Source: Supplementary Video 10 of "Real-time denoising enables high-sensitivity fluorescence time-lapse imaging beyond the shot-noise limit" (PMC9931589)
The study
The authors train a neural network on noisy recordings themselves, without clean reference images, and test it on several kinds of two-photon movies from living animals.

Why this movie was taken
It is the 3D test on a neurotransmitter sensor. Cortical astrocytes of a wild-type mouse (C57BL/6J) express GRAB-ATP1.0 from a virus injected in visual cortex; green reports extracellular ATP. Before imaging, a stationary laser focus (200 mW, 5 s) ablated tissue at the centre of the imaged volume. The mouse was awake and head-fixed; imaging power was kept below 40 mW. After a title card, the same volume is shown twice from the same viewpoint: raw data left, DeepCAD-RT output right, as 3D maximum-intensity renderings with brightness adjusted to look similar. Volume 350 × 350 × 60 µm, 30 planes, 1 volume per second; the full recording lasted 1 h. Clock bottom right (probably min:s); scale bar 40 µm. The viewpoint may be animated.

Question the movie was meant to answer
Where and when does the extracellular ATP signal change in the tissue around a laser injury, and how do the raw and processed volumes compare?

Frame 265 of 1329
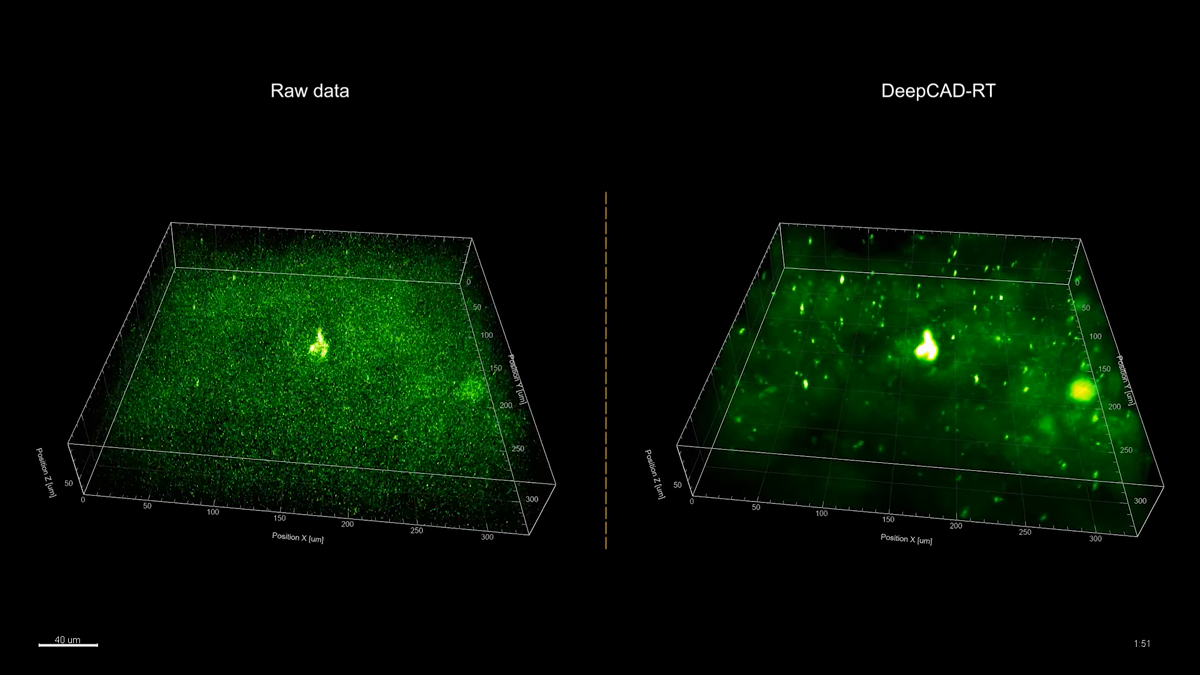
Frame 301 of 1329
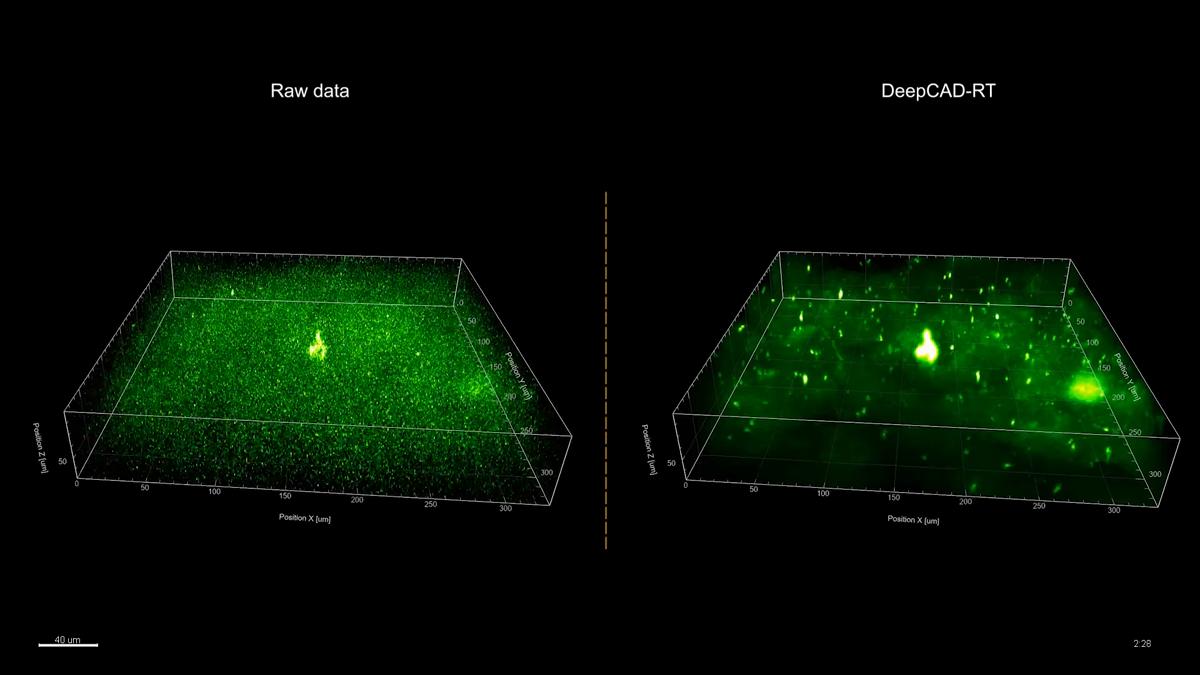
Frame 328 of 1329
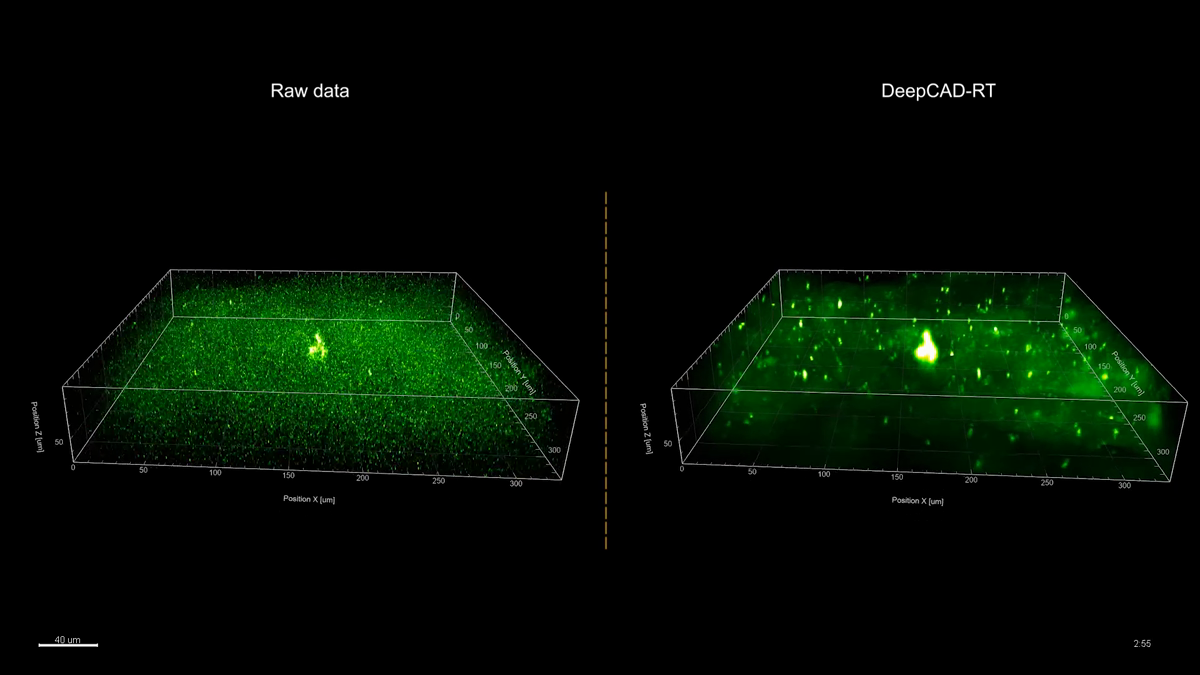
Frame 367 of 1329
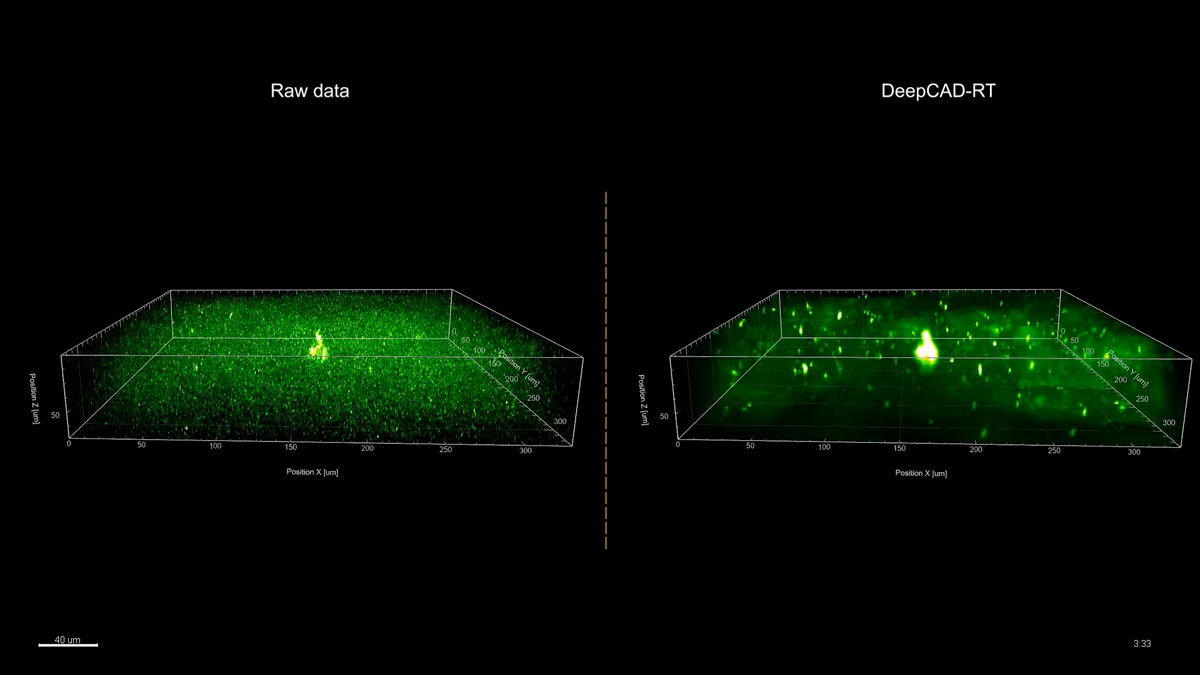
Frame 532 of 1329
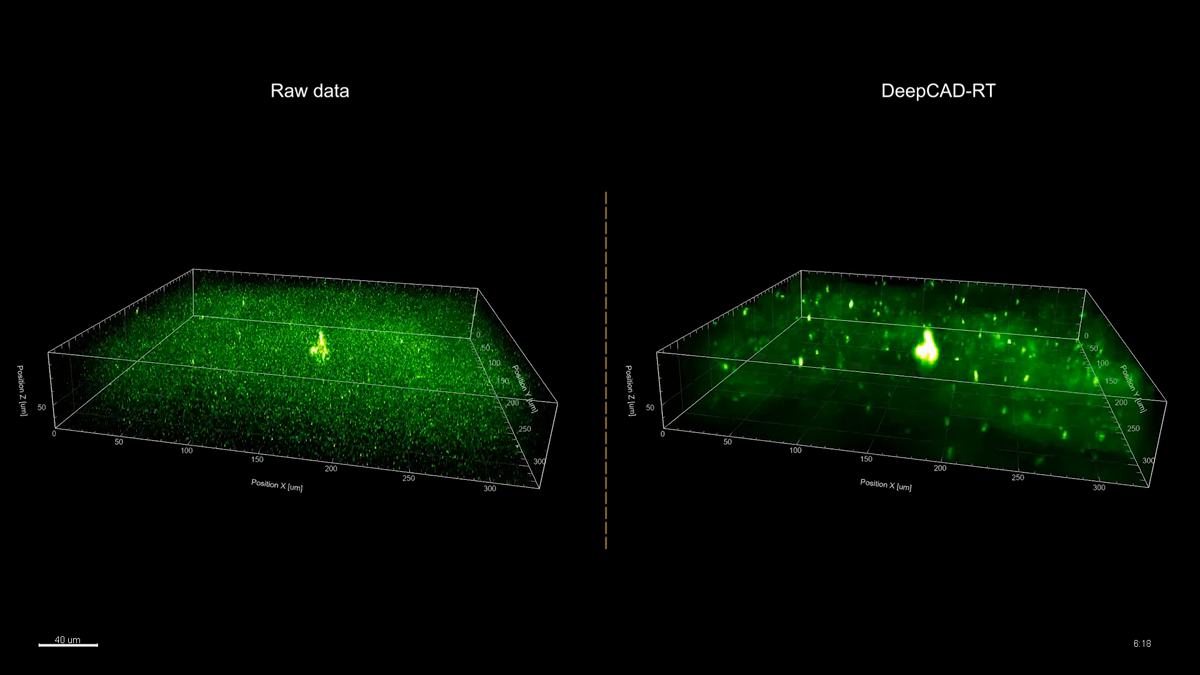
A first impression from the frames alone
ATP signals at the same sites become longer later in the recording. Seen: at the edge site the 1:48 pulse loses about two thirds of its signal by 2:06, and the 2:09 pulse is fading by 2:28. Release at or beside that site later lasts about 95 s (8:15-9:50), over a minute (from 12:15) and up to about a minute (from 15:45). The site about 100 µm from the core behaves alike: the 6:36 event is broad and dim within about 15 s, but the 15:57 event holds a plateau until about 17:00. Comparing each site with itself argues against a simple difference between short and long sources. Inference: release may become more sustained with time after injury, local ectonucleotidase clearance may weaken, or each site may recruit more sources. The late plateau ends with a half-drop in about 12 s, so clearance and sensor unbinding are still fast there, which favours longer release. The notes describe two duration classes but not this within-site trend. Only a few events support it.

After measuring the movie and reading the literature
Some repeat ATP flares last longer than before
Beside a tiny laser wound in one mouse cortex recording, 3 of 5 spots that released ATP repeatedly went from flares of under half a minute to one lasting about a minute, but one of the three later gave a short flare again, and the recording cannot show that time since injury is the cause.

ATP escaping from injured brain tissue is a signal to microglia, and the length of each release affects how far it carries. The first reader saw flares at the same places near a laser wound becoming longer. The tests needed to assign a cause (uninjured control, dead sensor, more animals, the full hour, blockade of ATP breakdown) cannot be run on these files, so what follows describes one recording.

I undid the rotating view; 156 static spots fit fixed positions with about 1 µm error. Three of five repeat sites gave a flare of 27 s or less and later one above 45 s. At the inner site three events last 18, 21 and 70 s, in raw and denoised panels alike. The right site went from 12 to 51 s. At the edge, early pulses of about 9-29 s were followed at 8:16 by one of 54-67 s.

Several measurements go against a trend. The later edge events lie 5-17 µm away, and a weak flare near the original edge spot at 11:38 again lasts only 27-30 s. A fourth site stays brief, 6 then 21 s. The fifth is flat when denoised (15, 15, 12 s), though the weak last event is 24 s in raw. Across 31 events, flares above 45 s number 0 of 11 before 7:20 and 8 of 20 after it (p=0.028, split chosen after looking); raw gives 0 of 11 and 6 of 20, not significant. The longest begin at 7:24 and 8:49, near a clock splice, and brief ones continue to 18:33.

In Video 9, two of three repeat pairs lengthen, only one cleanly (4 to 17 s), and within 15-30 s. So a change in duration does not require minutes of injury response.

Longer release is plausible: one 88 s plateau falls in 6 s. But that is at another site, and at the two focal sites falls became slower, so slower removal, a larger filled volume, fused pulses or closely packed neighbours remain possible. Lengthening also went with greater height at the inner and right sites.

The paper annotates one time and a size per event and plots no durations. Diverse ATP events with this sensor are known (review). What may be new is that one position can produce both brief and sustained events; full-hour raw traces with cell outlines would test it.

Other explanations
1. Neighbouring cells taken for one. Likely for the 12:15 and 15:43 edge events (5-17 µm off). Not excluded at 2-6 µm for the inner site or 4 µm for the right site, as no cell outlines are visible. 0.4.
2. Chance order of two duration classes. For: few events, post hoc split, raw 0 of 11 v 6 of 20 not significant, edge reversal, brief events to the end. Against: denoised p=0.028 and rho=0.50 in the other sites. 0.45 for the time trend.
3. Fused pulses. For: early edge pair 20 s apart; a small notch after the first peak at 8:16, 12:15 and 15:43 (a check plot). Notches not tested in raw. 0.3.
4. Larger release or sensor saturation. For: inner-site height 162, 231, 317 as it lengthens; right site 314 to 374; Video 9 94 to 404. Against: brightest edge flare is brief. 0.25.
5. Slower ATP breakdown. For: slower late falls at both focal sites. Against: 6 s fall after the 88 s plateau. 0.2.
6. Rendering, denoising, view or clock splice. Raw widths mostly agree and puncta are stable. Exceptions: 14:16 is 45 s denoised and 24 s raw; 16:14 at the top site 12 v 24 s. The splice lies near the step. 0.1.

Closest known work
Nearest opened: PMC10830686 (review, passages). It reports that Hatashita et al. 2023 (Glia; not opened) found spatiotemporally diverse spontaneous GRAB-ATP1.0 events in slices and anaesthetised mice. Same: sensor and diversity of events. Left as new: brief and sustained events at one tracked 3D position beside a laser injury (3 of 5 sites, one recording).
PMC7398694 (opened, passages): stimulation-evoked ATP wave in vivo lasting about 2 min; a wave, not repeated local release.
PMC9931589 (source, opened): same data, no durations.
Recalled lead, not found or opened: work by the sensor's laboratory on injury-linked astrocyte ATP flashes ("inflares"); searches 22, 26 and 39 missed it, so print coverage is incomplete.

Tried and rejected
Automatic peak finding gave many false events near the edge-on view; that interval was dropped and events listed by hand, which leaves selection bias. Triangulating late events from their own small view change put them outside the box; closest ray distances were used, which are minimum separations and so favour calling sites the same. Rejected: the reader's same-site reading of the 12:15 and 15:45 edge events; a steady lengthening; 95 s for the 8:15 flare (54-67 s at half height). Correction to my first draft: the denoised count above 45 s is 8 of 20, not 7, and the raw count is 6 of 20. Searches 22, 23, 26, 27, 28, 33, 34, 39 found no within-site duration study.

